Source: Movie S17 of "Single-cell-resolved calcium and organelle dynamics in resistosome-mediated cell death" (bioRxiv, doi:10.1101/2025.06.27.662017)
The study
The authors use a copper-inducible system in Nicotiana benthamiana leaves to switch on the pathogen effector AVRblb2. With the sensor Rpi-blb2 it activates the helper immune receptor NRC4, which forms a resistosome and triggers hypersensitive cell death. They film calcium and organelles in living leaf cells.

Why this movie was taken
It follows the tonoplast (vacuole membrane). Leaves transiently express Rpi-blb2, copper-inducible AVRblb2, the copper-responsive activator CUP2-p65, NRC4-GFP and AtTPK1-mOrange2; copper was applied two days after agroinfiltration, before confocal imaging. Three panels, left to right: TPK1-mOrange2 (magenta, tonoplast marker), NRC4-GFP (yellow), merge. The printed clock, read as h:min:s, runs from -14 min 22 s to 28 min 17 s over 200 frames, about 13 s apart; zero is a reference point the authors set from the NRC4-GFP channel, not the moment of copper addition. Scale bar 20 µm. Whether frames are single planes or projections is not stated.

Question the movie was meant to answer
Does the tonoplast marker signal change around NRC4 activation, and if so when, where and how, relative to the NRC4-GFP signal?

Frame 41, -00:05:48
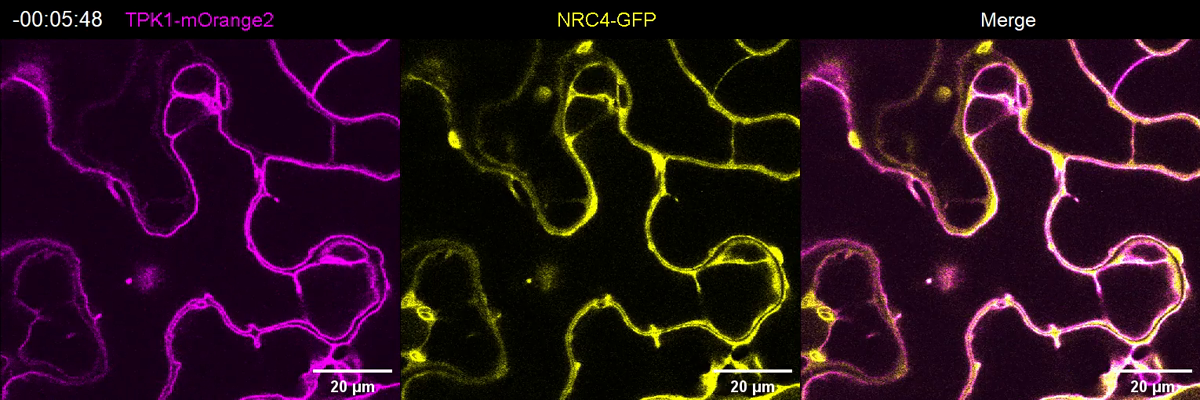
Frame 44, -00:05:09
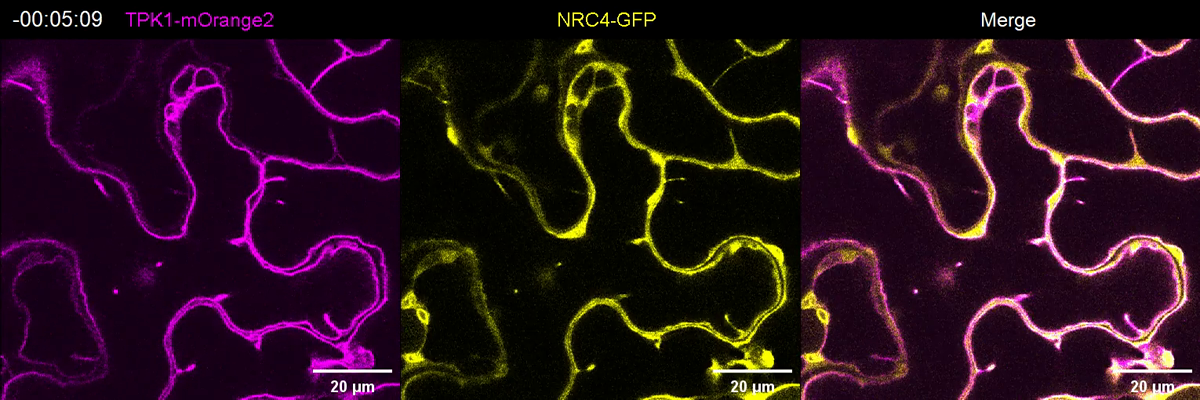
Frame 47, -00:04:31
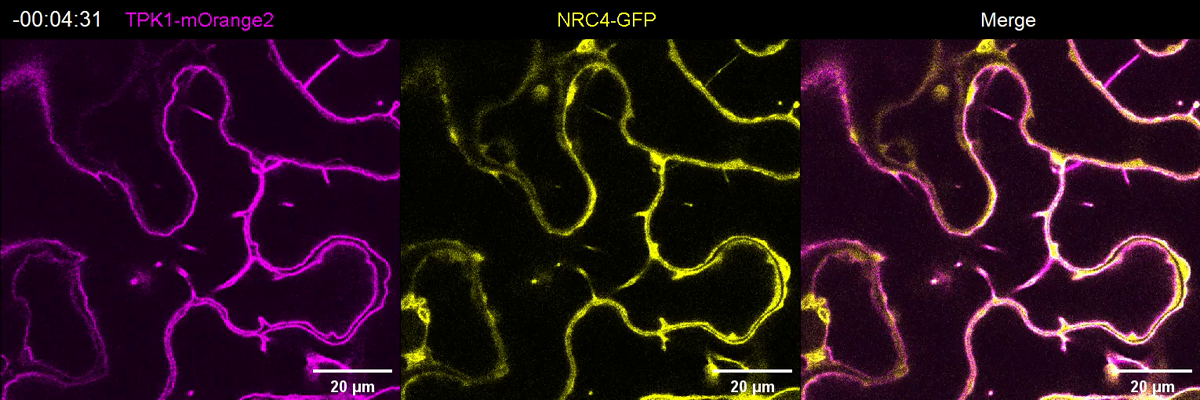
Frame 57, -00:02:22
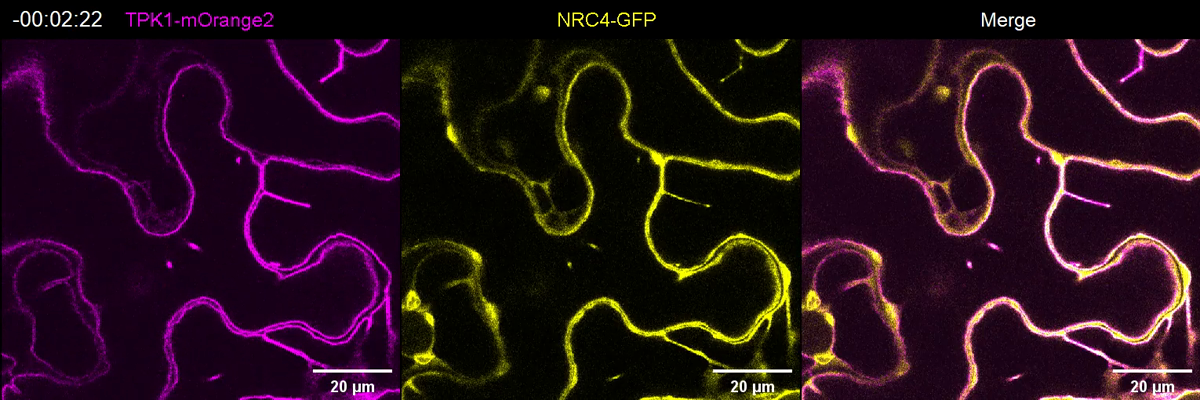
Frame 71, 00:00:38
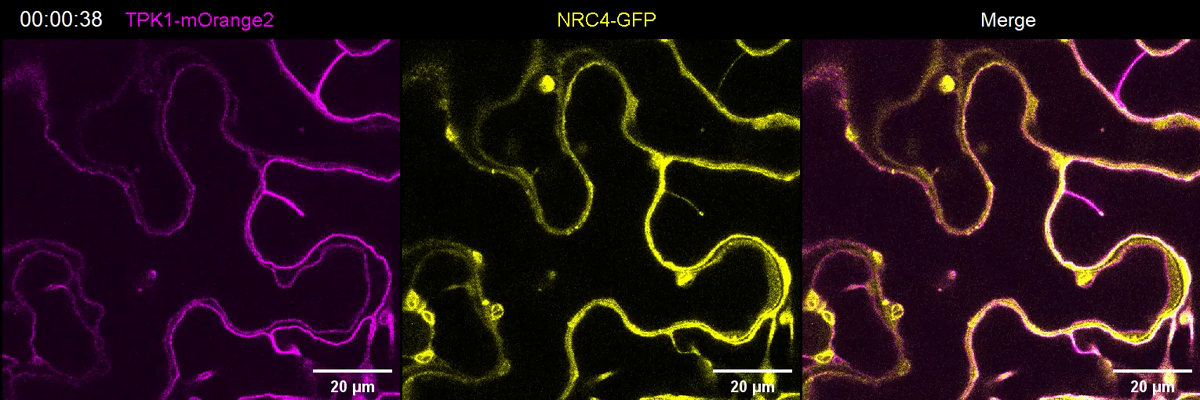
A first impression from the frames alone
One cell's tonoplast marker dims within about 80 s, before its NRC4 puncta are visible, while neighbours across the same walls stay bright. Seen: TPK1 in the central cell starts to dip near -02:22 and stands at 35-65% of baseline by zero (notes' measurements). The neighbour's membrane across the wall stays bright and NRC4 shows no matching fall. Fixed NRC4 dots become clear only around and after zero. Inference: the vacuole membrane is altered very early in NRC4 signalling, upstream of or parallel to visible clustering. This does not show that it precedes NRC4 channel activity, because channels could act before clusters can be resolved. TPK1 removal, mOrange2 quenching by cytosolic acidification, and membrane stretching or reorientation all remain open.

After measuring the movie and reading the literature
Vacuole-membrane marker dims before immune-receptor clusters appear
In one filmed leaf cell starting immune cell death, the fluorescent marker on the vacuole membrane lost about half its brightness over little more than a minute, roughly 0.7 to 1.5 minutes before receptor clusters could be measured; the paper's text places this loss after the clusters, and its cause is untested.

The cause of this dimming is untested: no pH reading, pH-insensitive tonoplast marker or NRC4-dead control exists in the movies opened, and the nearest test weakened the pH explanation.

What is seen: in one cell of Movie S17 the tonoplast marker falls before NRC4 clusters can be measured. Five of five wall pieces have midpoints between -2.12 and -1.94 min, fall over about 64-89 s, and reach 0.33-0.46 by zero. Across the right-lobe wall the neighbour stays near 0.85. NRC4 contrast on the upper-left wall rises at about -30 s, but only back to the level seen while cytoplasm was streaming; on the lower wall a fixed pattern may start at -1.3 min. The lead is therefore 0.7-1.5 min. NRC4-GFP itself falls by a fifth to a quarter on the upper-left wall, contrary to the first reading, and rises at the right lobe.

Repeats are limited. In S18 projections two of two cells are about half at zero, but only one of two had fallen a frame earlier, and the control cell dipped to 0.77. In S23 one of three walls agrees, one loses both signals, one does not fall by zero, and on one wall NRC4 contrast rises before TPK1 falls. A general order is not established.

The paper reports the fall but says the signal stayed uniform until puncta appeared. Its Fig. 6F, from this movie, shows a bright membrane at -1.9 min and a dim one at 0.0, where the first punctum is marked. Fig. S11D scores covered area, still about 98% at zero. Strand blebbing about 2 min before puncta is already reported. What is left as new is the timing of the brightness fall, in one cell.

The marker dims; membrane damage is not shown. The outline remains traceable. In one vacuole patch the background does not rise at the fall, although NRC4 background creeps from about 3 to 4 grey levels near the end. mOrange2 is pH-sensitive, and mOrange2-MAP4 falls to about half before zero in one S12 cell, though microtubule disassembly could explain that. SOBIR1-mCherry, with a pH-insensitive tag, falls in the same window in one S15 cell, as does NRC4 there. Acidification is thus a leading guess at about 35%, with a general red-signal drop and protein loss close behind. The order relative to calcium comes from the paper's text, not from this movie.

A pH-insensitive TPK1 tag with pH and calcium sensors would decide it.

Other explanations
1. General drop of red relative to green signal in activated cells (membrane or cytosol leaving the plane, redistribution, NRC4 enrichment sustaining GFP), about 25%. For: MAP4, SOBIR1 and mRFP all fall relative to GFP; in S15 NRC4 falls too (1.12 to 0.68); one S23 wall loses both. Against: S18 is a projection; W1 does not move.
2. Removal, cleavage or degradation of membrane fusions, about 22%. For: SOBIR1-mCherry dims and is reported to lose coverage. Against: over half would go in about 70 s on all wall pieces; no signal rise in the vacuole patch, though cleaved mOrange2 could be dim there.
3. Stretching, tilt or unfolding, about 10%. For: fragments appear in the central vacuole at frames 58-64 and the inner layer shifts. Against: equal fall on stationary W1.
4. Focus drift or bleaching, about 5%. For: neighbour dips. Against: drift under 1 px, step shape, brighter neighbour membrane.
5. Tonoplast rupture, about 3%. For: a small late rise of NRC4 background in one vacuole patch, 2.8-3.6 to 4.0 grey levels near the end, of unknown cause. Against: continuous outline and no rise at the time of the fall.

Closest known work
Nearest: the source preprint 10.1101/2025.06.27.662017 (passages and three figures opened). Same movie, same fall, and strand blebbing at about -2 min. What is left as new: the brightness fall is timed, in one cell, before puncta and not after.
PMC11530775 (passages opened): review of acidification and calcium in plant cell death; its Fig. 1 legend says, for pattern-triggered immunity, that acidification has not been measured and is assumed to follow loss of vacuole integrity. No NRC4 or tonoplast kinetics.
PMC4474633 (passages opened): lists mOrange2 among pH-sensitive red proteins (pKa above 6), mCherry as essentially insensitive (pKa below 5); animal secretory cells.
PMC11467418 and PMC3466136 (not opened, search openings only): an NLR that starts death at the vacuole; order of events in lace-plant cell death.

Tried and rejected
Drift, bleaching, repeated frames and saturation as the cause of the S17 fall. Lag-1 correlation as a puncta measure: it rises when streaming slows. Pure mOrange2-specific quenching: weakened by SOBIR1-mCherry. Cytosolic mRFP in S4 as a clean control: too much redistribution. The +10.7 min neighbour fall as an independent repeat: withdrawn, since several walls fall within about 40 s. S7, S11 and S19 not opened (five-movie limit).

